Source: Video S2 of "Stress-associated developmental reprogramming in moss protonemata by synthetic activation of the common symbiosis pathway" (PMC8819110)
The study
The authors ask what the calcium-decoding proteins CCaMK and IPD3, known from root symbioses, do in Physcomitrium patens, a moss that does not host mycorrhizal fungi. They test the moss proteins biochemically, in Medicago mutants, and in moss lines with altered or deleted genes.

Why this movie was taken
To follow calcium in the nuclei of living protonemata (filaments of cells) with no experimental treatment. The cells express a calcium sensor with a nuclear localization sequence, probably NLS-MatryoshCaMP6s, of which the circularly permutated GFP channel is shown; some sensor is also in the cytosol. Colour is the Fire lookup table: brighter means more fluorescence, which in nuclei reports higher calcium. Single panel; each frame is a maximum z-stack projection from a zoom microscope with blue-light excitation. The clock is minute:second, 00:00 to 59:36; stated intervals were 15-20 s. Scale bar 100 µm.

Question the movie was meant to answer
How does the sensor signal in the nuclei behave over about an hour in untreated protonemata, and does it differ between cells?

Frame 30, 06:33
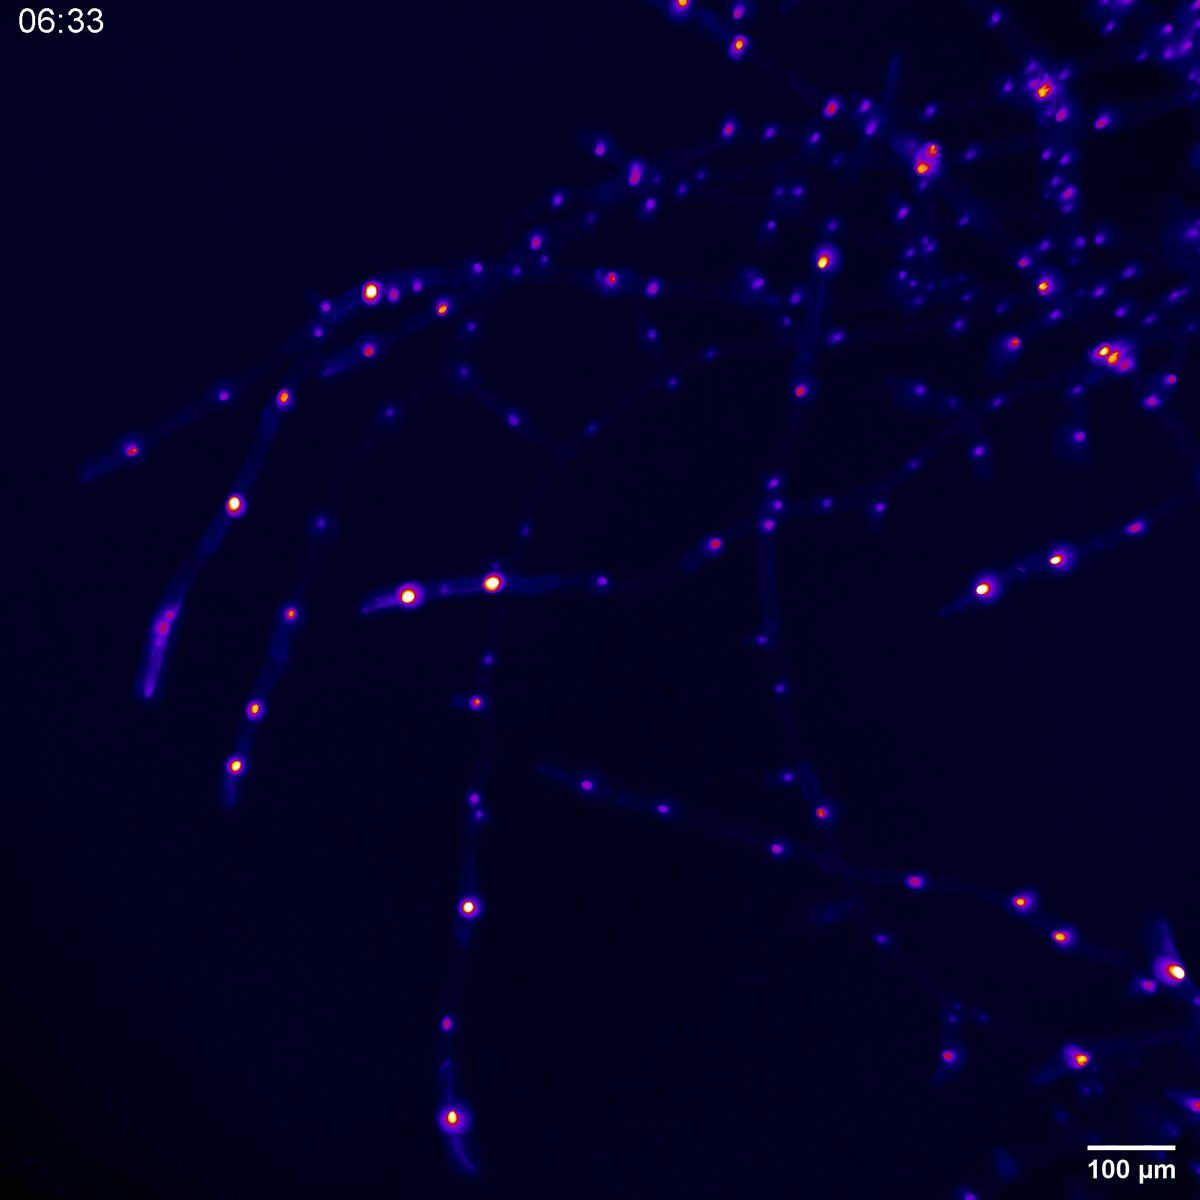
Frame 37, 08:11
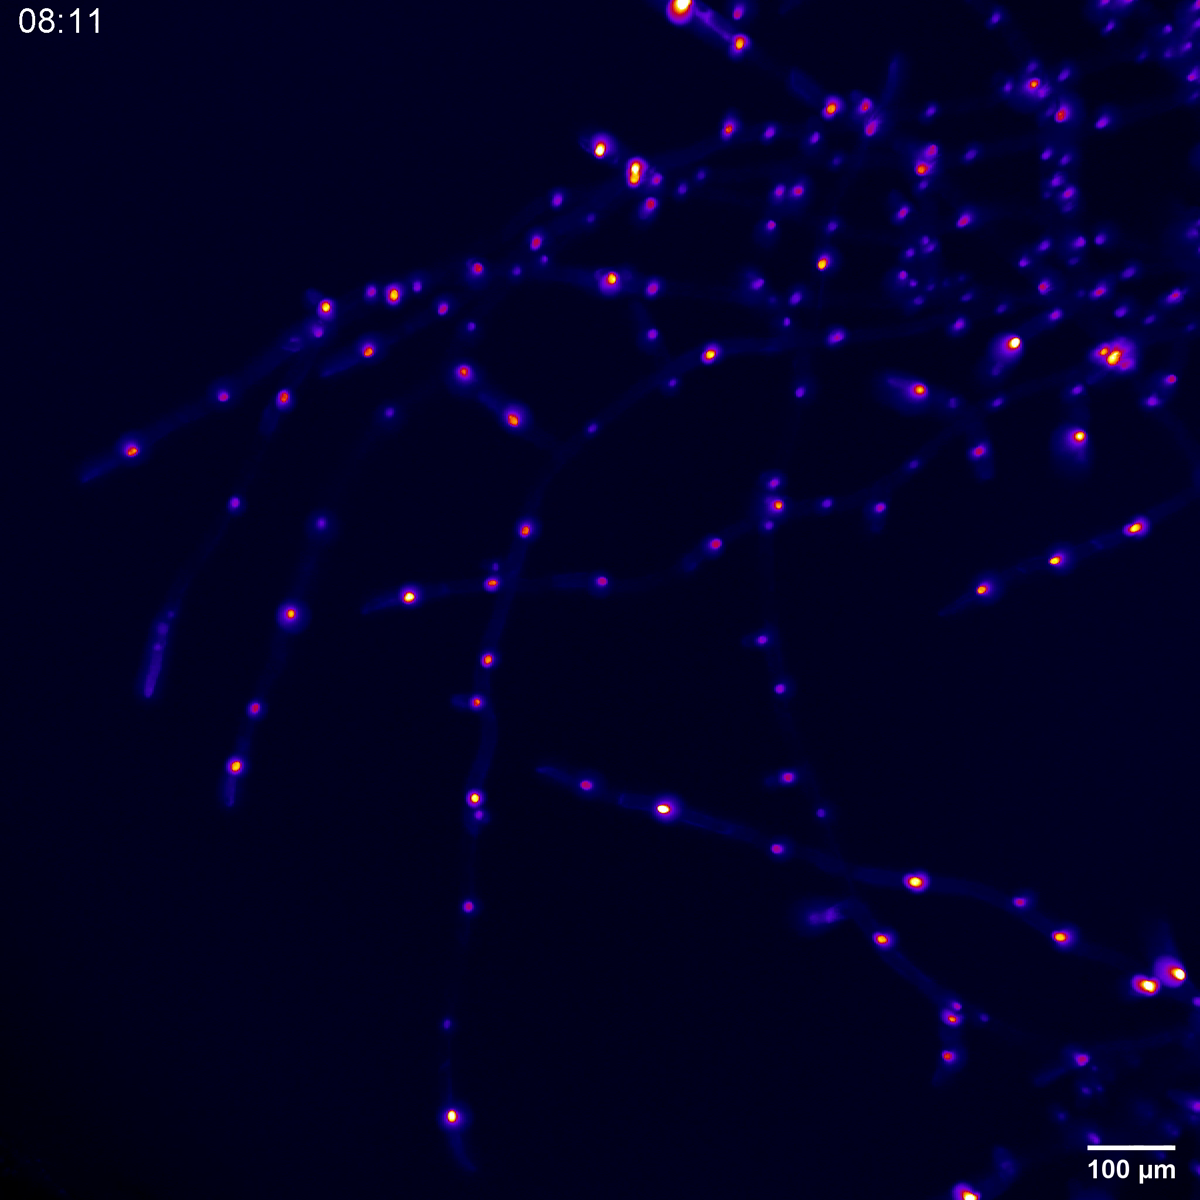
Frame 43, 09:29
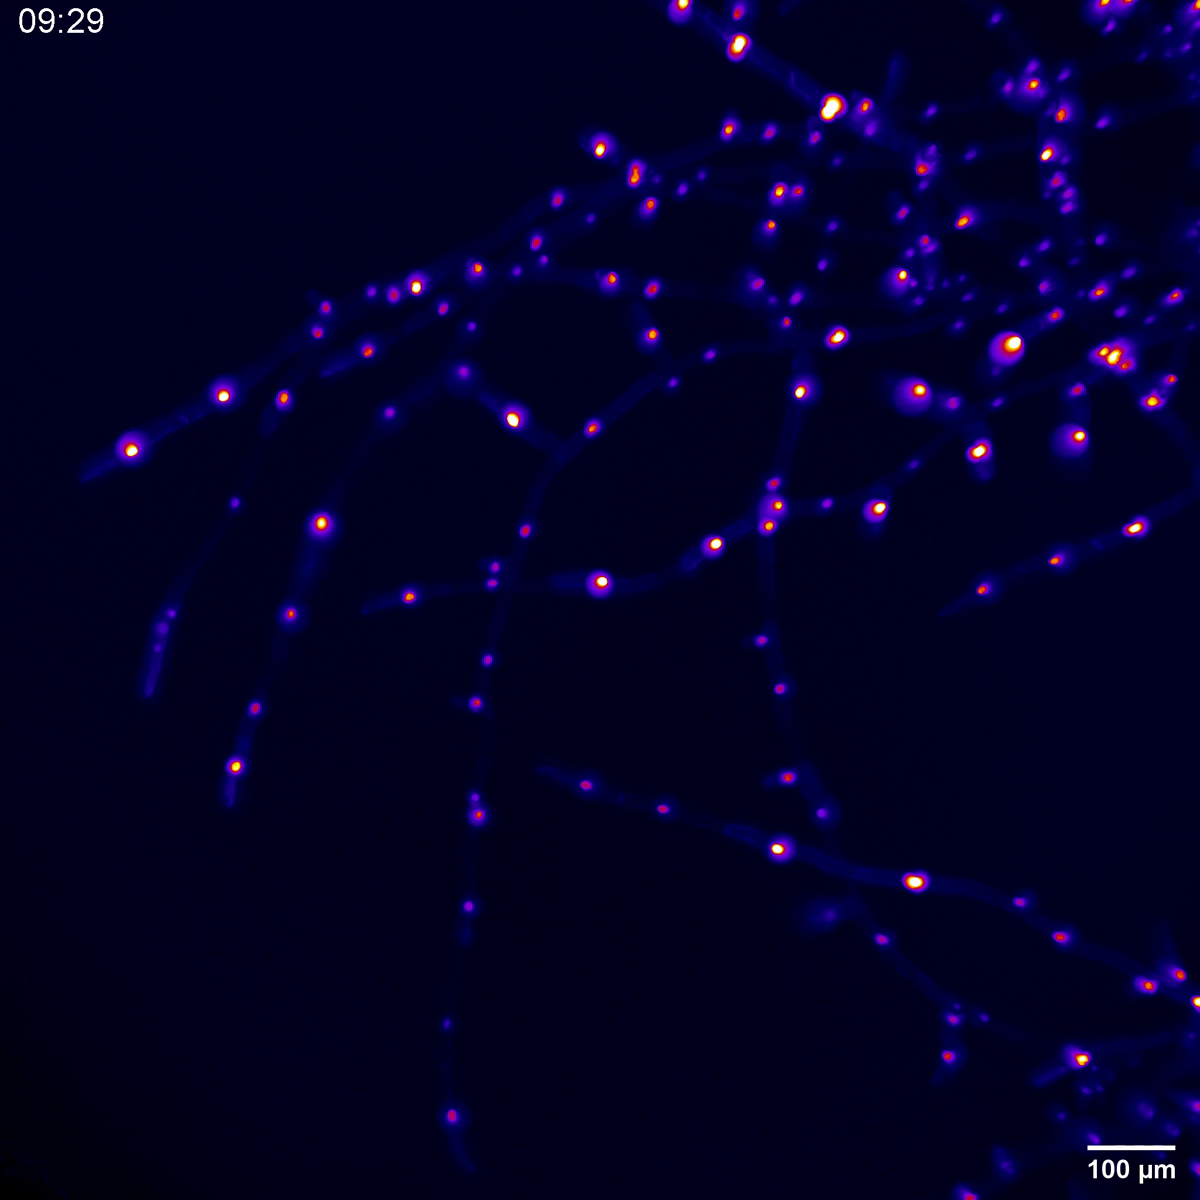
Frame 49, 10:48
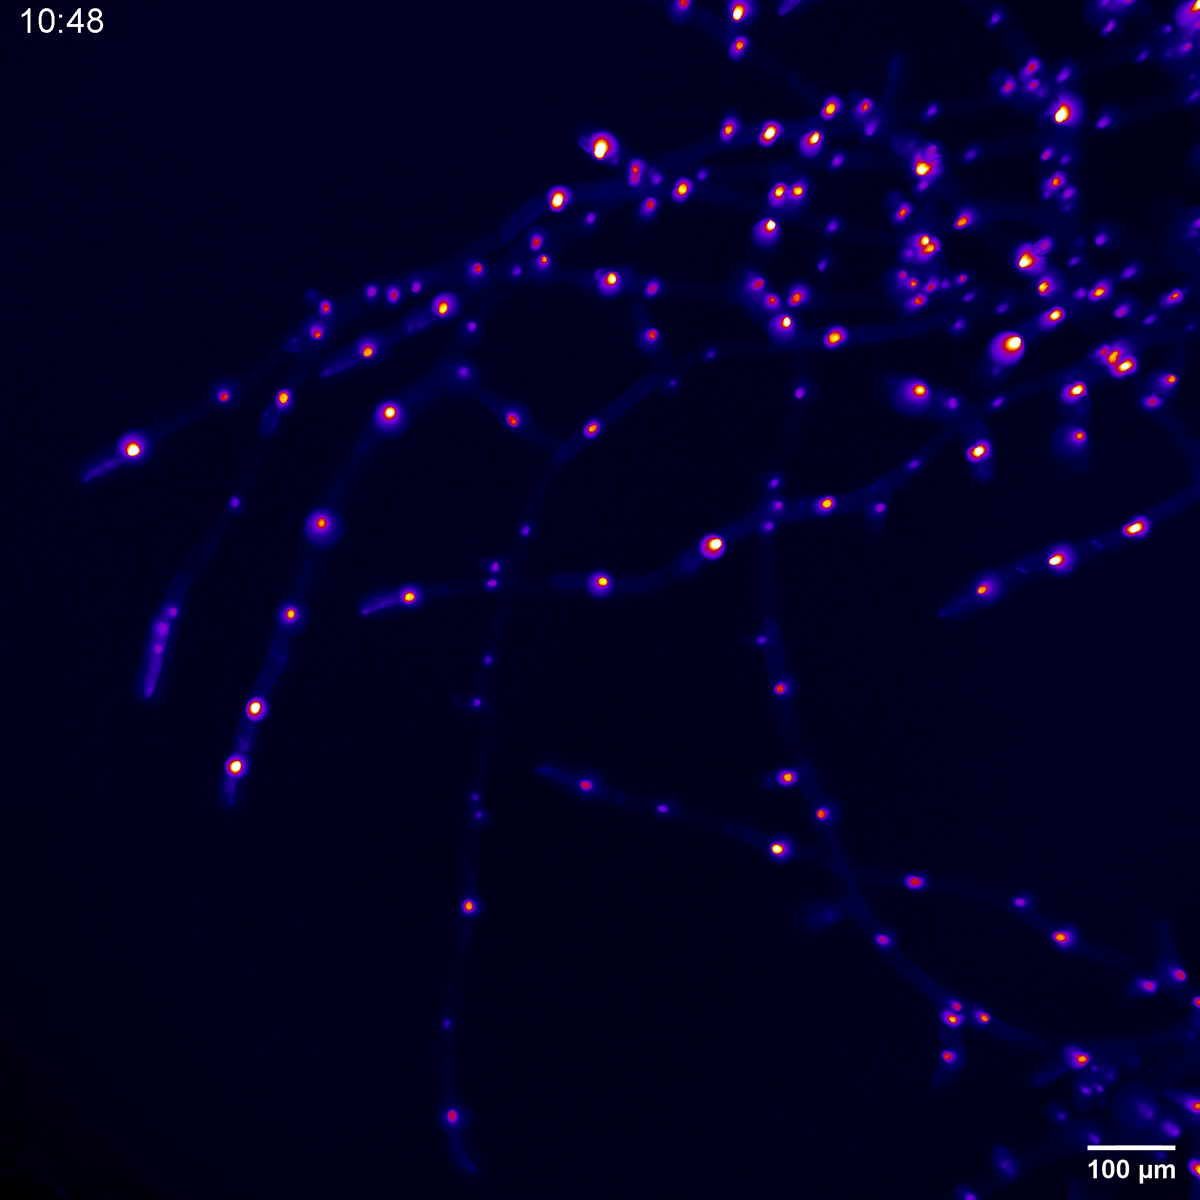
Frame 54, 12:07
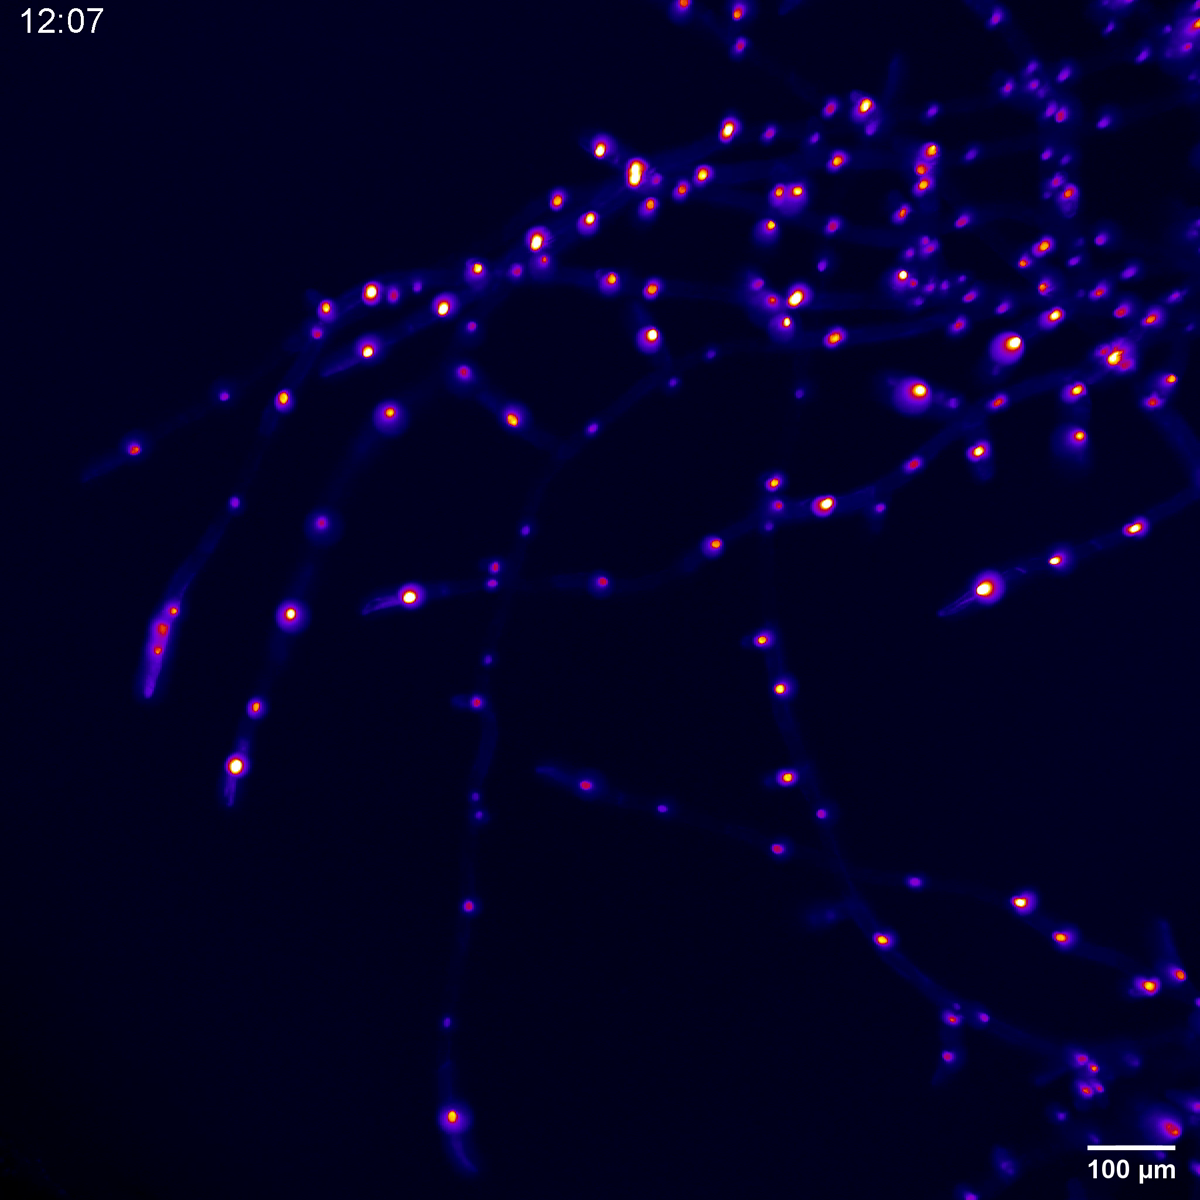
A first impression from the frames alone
Separate tips share a similar slow calcium interval of about 5-9 minutes, without sharing phase. The frames show bright tip nuclei recurring at similar spacing. The leftmost tip is bright near 09:29, 16:22 and 25:13. The tip beside the dividing cell is bright near 11:47, 18:20 and 26:51. The long filament's tip is bright near 12:07-13:06, 20:18 and 25:13, and the lower tip near 13:25, 21:56 and 26:51. The short filament surges near 05:14 and 11:27. The dividing cell rises near 06:33, 12:07, 20:18 and 26:31. The notes conclude that there is no common rhythm, but cells could be out of phase and still have a similar intrinsic period. In the leftmost tip and the tip beside the dividing cell the gap lengthens before clear spiking stops. Inference: tips may be slow relaxation oscillators limited by store refilling, losing excitability as the hour passes. With only two to four events per cell, chance is not excluded.

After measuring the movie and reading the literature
Moss tip nuclei pulse calcium every 6.6 minutes
In one film, eight moss tip cells gave three to five calcium pulses about 6.6 minutes apart, more evenly than chance allows and not in step between filaments; the cells just behind pulse at the same interval, and the source paper already reports this period.

The movie has no dark-adapted or low-light control and no channel perturbation, so the cause of the rhythm is untested; and the one other movie does not show the same shared tip rhythm.

Within this movie the reader's observation holds. I recovered intensity from the Fire colours and removed repeated frames (183 distinct images about 19.65 s apart). Eight tips, the dividing cell included, give 22 intervals with mean 6.6 min and SD 1.15. Of these, 20 of 22 lie between 5 and 9 min, and in 6 of 8 cells every interval does (7 of 8 at a strict threshold). The long filament's tip gives 5.9, 6.5, 6.5 and 5.9 min. Random firing with the same counts, the same falling rate and up to 4.5 min of dead time gives an SD of 3 min or more. The result survives leaving out any one cell.

Tips of different filaments are no closer in time than shifted controls (P=0.29). Cells within a filament are another matter: 53% of peaks fall within 1 min of a neighbour's peak, against 29% expected. The lags change sign, so this is not a fixed wave, but neighbours are not independent, and light spread between close nuclei is not fully excluded.

Two parts of the interpretation fail. The gap does not lengthen before tips fall silent: 2 of 8 lengthen, 2 shorten and 4 do not change. What falls is pulse height, with the last peak below the tallest in 8 of 8 tips. Nor is the interval a property of tips: second cells average 7.0 min (p=0.38). Store refilling remains a guess.

Most of the field starts bright and falls within 3 min, then bursts and quietens, which would suit an episode set off by mounting or light. But 2 of 8 tips show no such fall.

The paper already has the core result: median period 6.4 min, mean 7.6, duration 2.2 min, no apical-subapical difference, plotted in Figure 7 and Figure S10. It warns of blue light itself. A 2026 moss study reports a characteristic interval per cell for cytosolic waves under chitin; Arabidopsis root nuclei spike during growth without repeating. What I add is a test of regularity and phase.

One weak lead remains: 9 of 18 older cells, and 0 of 14 first or second cells, have a mean interval under 5 min. Much of the difference disappears among isolated nuclei (6.1 against 6.7 min), so crowding may explain a good part of it. The deposited image stacks would be the place to settle it.

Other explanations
1. Chance spacing from a falling random rate. For: only 3-5 events per cell. Against: rejected with dead times up to 4.5 min and with any one cell left out. 3%.
2. Common optical or display effect. For: the opening fall is shared by most spots. Against: tips peak at different times, and the orange reference is almost flat while cpGFP spikes in the paper's traces (Fig. 7C). 2% for the spikes; not excluded for the opening fall.
3. Pulses evoked or reset by blue excitation or mounting. For: opening fall, quiet gap, burst and fade, and the authors raise blue light themselves; in PMC12944216 short adaptation raises spontaneous cytosolic waves. Against: 2 of 8 tips show no opening fall, and no control exists. 55% as a contributor.
4. A tip-only rhythm linked to growth. Against: second cells have the same interval and the paper finds no difference. 5%.
5. Pulses passed or coordinated between neighbours in a filament. For: 53% of peaks within 1 min of a neighbour against 29% expected. Against: tip-to-second-cell lags change size and sign, from -3.9 to +2.6 min while both are active, and the mean lag is not shorter than chance (P=0.12), so there is no fixed wave. Partial coupling 40%; sole cause of the rhythm 5%.

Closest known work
PMC8819110 (source; opened): same movie and same period, with tip and second cell compared. Left as new: the test against chance, no synchrony between filaments with closer timing of neighbours, and no lengthening in tips.
PMC12944216 (opened in passages), the nearest other paper: cytosolic GCaMP6f in moss protonemata under chitin; within-region interval CV 19% against 45% across regions, 'each cell had a characteristic oscillation frequency', adjacent regions not synchronous, more spontaneous waves after short adaptation. Same: regular interval per cell without shared phase. Differs: cytosol, chitin, 1-5 min, no synchrony between neighbours.
PMC6814746 (opened in passages): nuclear calcium releases during Arabidopsis root growth without a symbiont; 'no multiple spikes per cell were observed' (figure legend), so not a repeating rhythm.
PMC11839481 (search abstract only): autoactive CNGC15 mutant with spontaneous low-frequency oscillations.

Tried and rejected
Lengthening before silence: absent in tips. It is present in deeper cells (17 of 19 lenient, 11 of 13 strict), so it is not a tip property.
Tip-only rhythm: rejected against second cells (p=0.38).
Shared clock across the field: vector length at most 0.10 for non-tip nuclei; tips not synchronous (P=0.29).
Full independence of every cell: withdrawn, because neighbours pulse close together.
Fixed tip-to-base wave: lags change sign.
Late sudden jumps after 33 min also appear in fixed regions, so they are not tracking jumps; not pursued.
A check gave no output and was rerun as; a check stopped at plotting and was replotted in a check.

